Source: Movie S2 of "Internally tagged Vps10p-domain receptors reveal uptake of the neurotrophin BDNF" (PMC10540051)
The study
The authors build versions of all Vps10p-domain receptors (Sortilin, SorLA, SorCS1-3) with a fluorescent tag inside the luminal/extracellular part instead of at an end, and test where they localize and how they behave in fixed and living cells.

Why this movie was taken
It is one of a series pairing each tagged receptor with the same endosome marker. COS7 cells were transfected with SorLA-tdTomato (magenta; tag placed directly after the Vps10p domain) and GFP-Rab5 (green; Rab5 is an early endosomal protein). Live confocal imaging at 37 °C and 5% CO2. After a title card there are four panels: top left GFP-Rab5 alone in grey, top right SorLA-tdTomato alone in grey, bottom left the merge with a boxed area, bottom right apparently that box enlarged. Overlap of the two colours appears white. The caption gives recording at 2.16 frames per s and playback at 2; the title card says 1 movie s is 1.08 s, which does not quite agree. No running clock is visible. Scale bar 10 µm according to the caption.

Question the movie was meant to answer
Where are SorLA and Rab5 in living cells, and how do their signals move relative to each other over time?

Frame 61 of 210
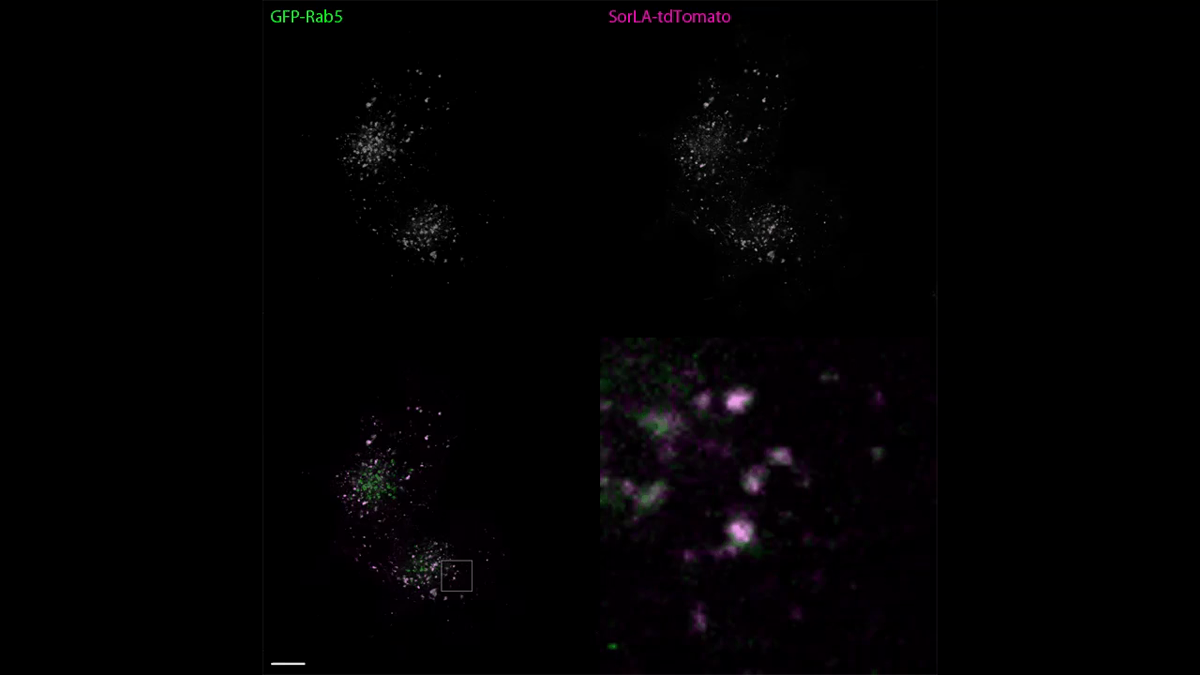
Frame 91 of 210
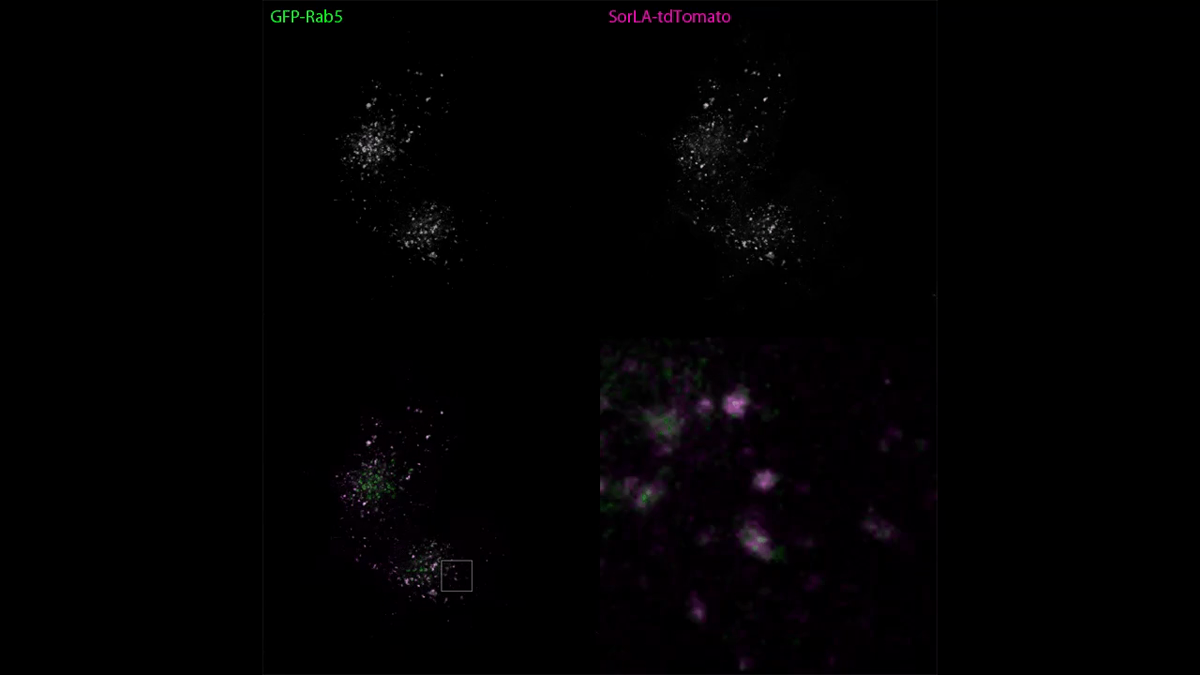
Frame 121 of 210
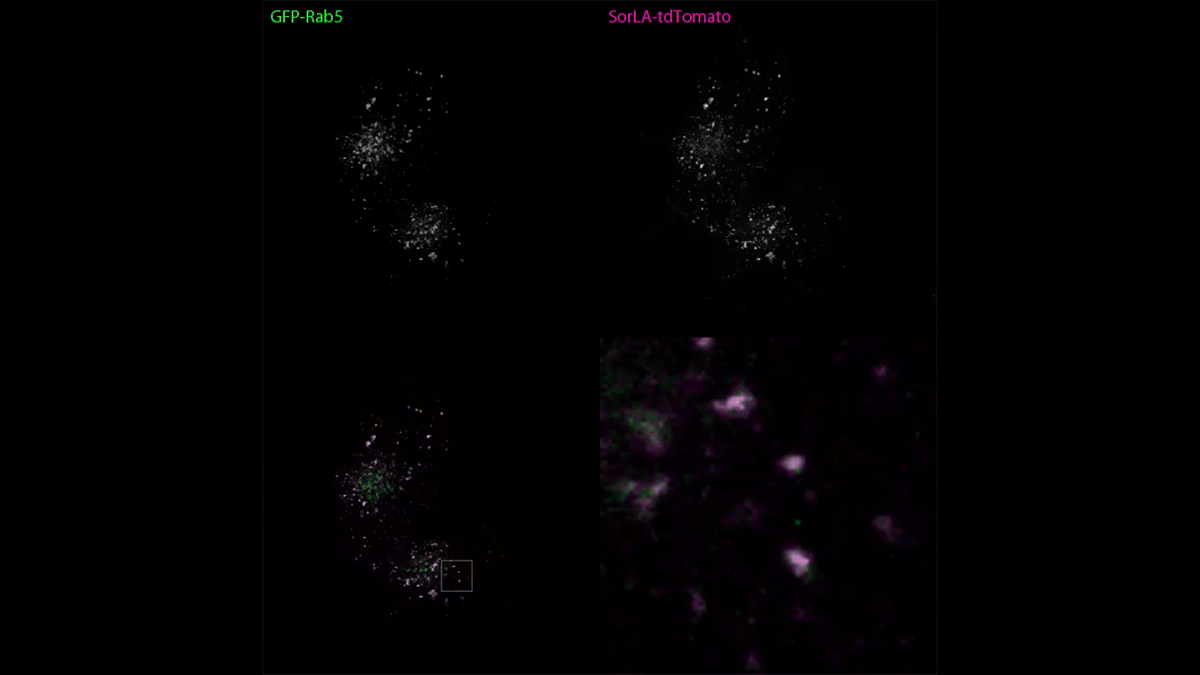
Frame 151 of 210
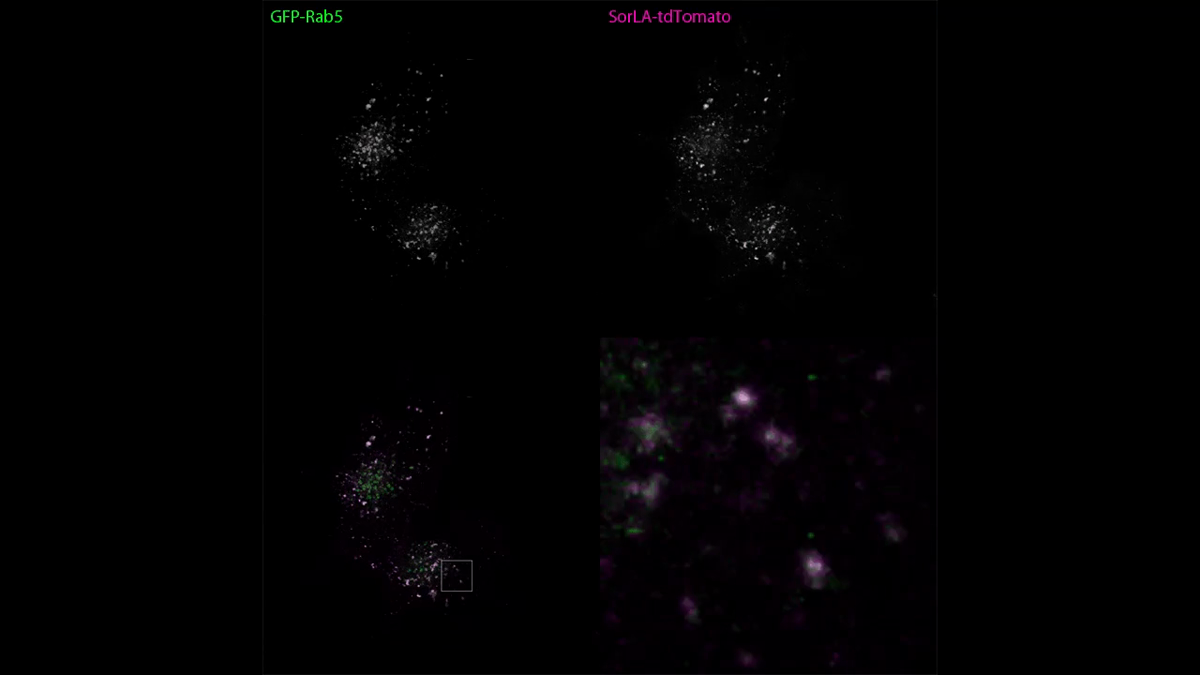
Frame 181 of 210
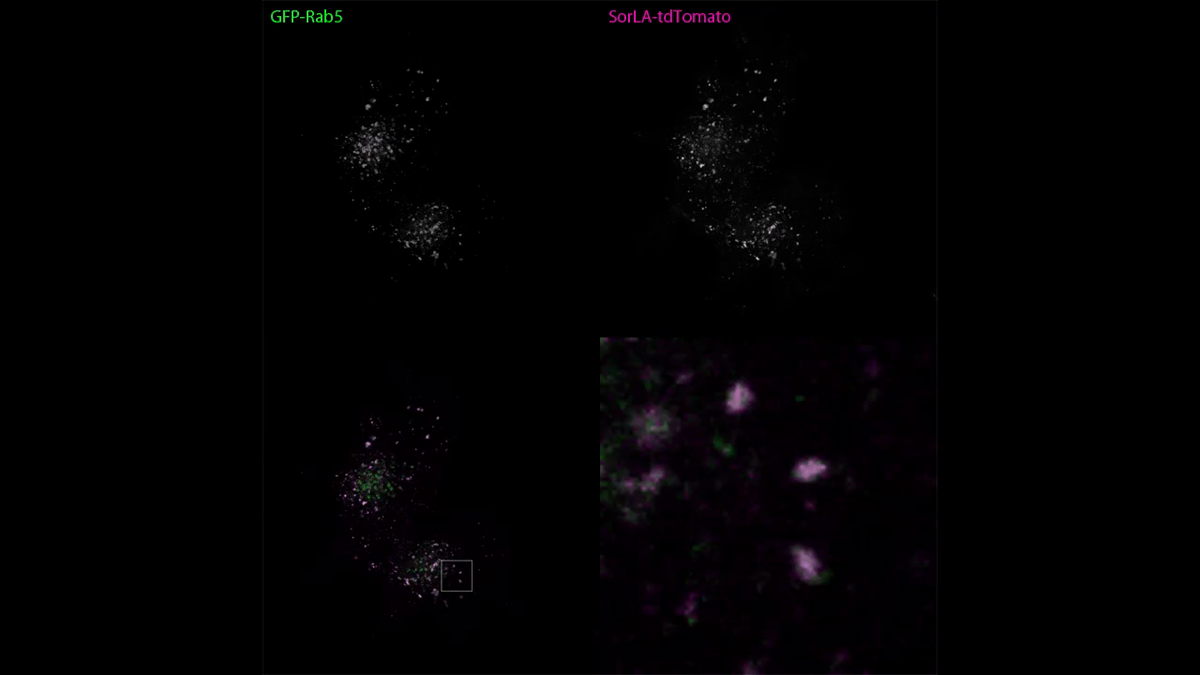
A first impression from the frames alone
Persistent Rab5-rich, SorLA-poor patch rides on one side of a moving endosome. Seen: in every recorded image the endosome has a Rab5-dominated zone off its SorLA peak, mostly on its cell-edge side. The zone stays while the endosome travels about 2 µm and changes shape, and neighbouring endosomes lack a matching offset. Known: Rab5 and its effectors can form membrane domains, and endosomes can dock before fusing. Inference: this is either a stable Rab5 domain from which the receptor is excluded, or a SorLA-poor early endosome docked for seconds without mixing. Either would mean receptor and Rab5 are not uniformly mixed within one compartment.

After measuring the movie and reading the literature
Rab5-rich patch travels beside a SorLA endosome
One moving early endosome loaded with the sorting receptor SorLA keeps a small spot beside it, rich in Rab5 and poor in receptor, in all ten images of a recording of about four seconds; this may be a small vesicle or bud attached to it, or a part of its own membrane, and both kinds of arrangement are already known.

What cannot be tested comes first. One membrane or two touching ones cannot be told apart in this compressed confocal movie; that needs super-resolution or EM and a domain marker. The finding is one endosome in one cell.

Early endosomes are patchworks: vesicles dock and fuse, cargo is sorted, and Rab5 gathers in domains. The first reader saw a Rab5-rich, SorLA-poor patch riding on one endosome. The patch is real. The movie contains ten recorded images, about 4.2 s. The endosome has the patch in 10/10; two comparably bright neighbours have it in 0/10 each at the main setting. Across 24 settings the target stays far ahead, although neighbours reach 6/10 and 3/10 at the loosest. The same lower-right sector is filled in 10/10 images for the target and at 3 of 2409 random places. The patch holds about a tenth of the object's GFP, sits 0.5-0.7 µm from the SorLA centroid, and follows the endosome over 2 µm net displacement with correlation 0.99.

A scan lag should turn with motion; the patch does not. A channel shift should affect the neighbours; it does not. The separate grey panels reproduce the downward offset, about 60 nm relative to neighbours, but not the sideways one, so compression limits precision. A SorLA-rich zone opposite is not specific: neighbours score as high.

In 3/10 images GFP has a second maximum beyond the SorLA body; in 7/10 only a shoulder or plateau. I favour an attached Rab5-positive vesicle or bud at about 55%, with a Rab5 domain on the same membrane a serious rival. The first reader's two options both remain. The further statement about 'one compartment' is not shown.

Of four other movies opened, one has a clear persistent case, a SorCS2 spot at 8/10; Sortilin is suggestive, SorCS1c-alpha intermittent, SorCS3 undecided. None repeats it for SorLA.

The source passages describe cotransport only. Figure 5 marks fusion and fission for SorCS1c-alpha and SorCS2, not SorLA; Figure 6 shows the same SorLA and Rab5 pair in fixed neurons, with colocalization arrows only. The nearest known work is Rab5 vesicles docking on sorting endosomes for seconds; Rab5 nanodomains apart from cargo are also known. What is left as new is a single example with SorLA.

Conclusion: a well-measured, probably ordinary example of early endosome heterogeneity.

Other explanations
1. Rab5 domain in the same membrane, poor in SorLA: about 30-35%. For: constant side, shoulder in 7/10 images; Rab5 domains established. Against: distance beyond the body radius, second maximum in 3/10.

2. Compression or display artefact: about 5%. For: MP4 chroma smear; sideways offset absent in the grey panels. Against: the patch weakens in image 7 and recovers in image 8; downward offset reproduced in an independent region. The original data are not available.

3. Chance neighbour in projection: about 3%. Against: co-movement 0.99; random places pass 3 of 2409.

4. Sequential-scan lag: <2%. Against: patch stays at 31-61 degrees during steps toward -157, -67, -54 and -14 degrees; a neighbour with steps to 1.1 µm has 0/10. Scan mode not stated in the Methods passages read.

5. Channel misregistration: <2%. Against: two bright neighbours 0/10 at the main setting, constant panel shift. No bead control exists in the material.

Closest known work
Nearest: PMC9359993 (FERARI; opened in passages). Rab5 vesicles dock on SNX1 sorting endosomes in worms and HeLa cells for seconds, with about 4 s periodicity in HeLa. Same: Rab5 element attached to a sorting endosome for seconds. Differs: marker SNX1, not SorLA; our body is itself Rab5-positive; no arrival or departure seen.
PMC6771687 (opened in passages): Rab5 nanodomains on early endosomes with separate cargo domains. Same: Rab5 and cargo not uniformly mixed. Differs: super-resolution/EM on sections, no SorLA.
PMC7279886 (opened in passages): Rab5 domains reconstituted in vitro; cites earlier work on domains on endosomes. Differs: no receptor, no cell.
PMC8858569 (opened in passages): SorLA endosomal targeting; no Rab5 offset in those passages.
PMC2808209 (abstract only): Rab4 segregated from Rab5 membranes.
Left as new: only that such a pair was followed with SorLA, in 1 endosome. The 8 searches returned no such report, but cover open papers by title and abstract only.

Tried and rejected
Whole-object centroid offset: 0.7-1.6 px, hardly above neighbours, because the patch is only about 10% of the GFP. A first loose residual rule gave scattered hits on neighbours; the stricter rule removed them, and a 24-setting check shows neighbours do pass at loose settings. A reverse, SorLA-rich domain was tested and is not specific to the target. Sideways offset in the grey panels not confirmed. Scan lag, misregistration and chance overlap rejected. A first script failed on a syntax error and was rerun as a check. Earlier count of '2 of 4 movies' narrowed to 1 of 4 clear.

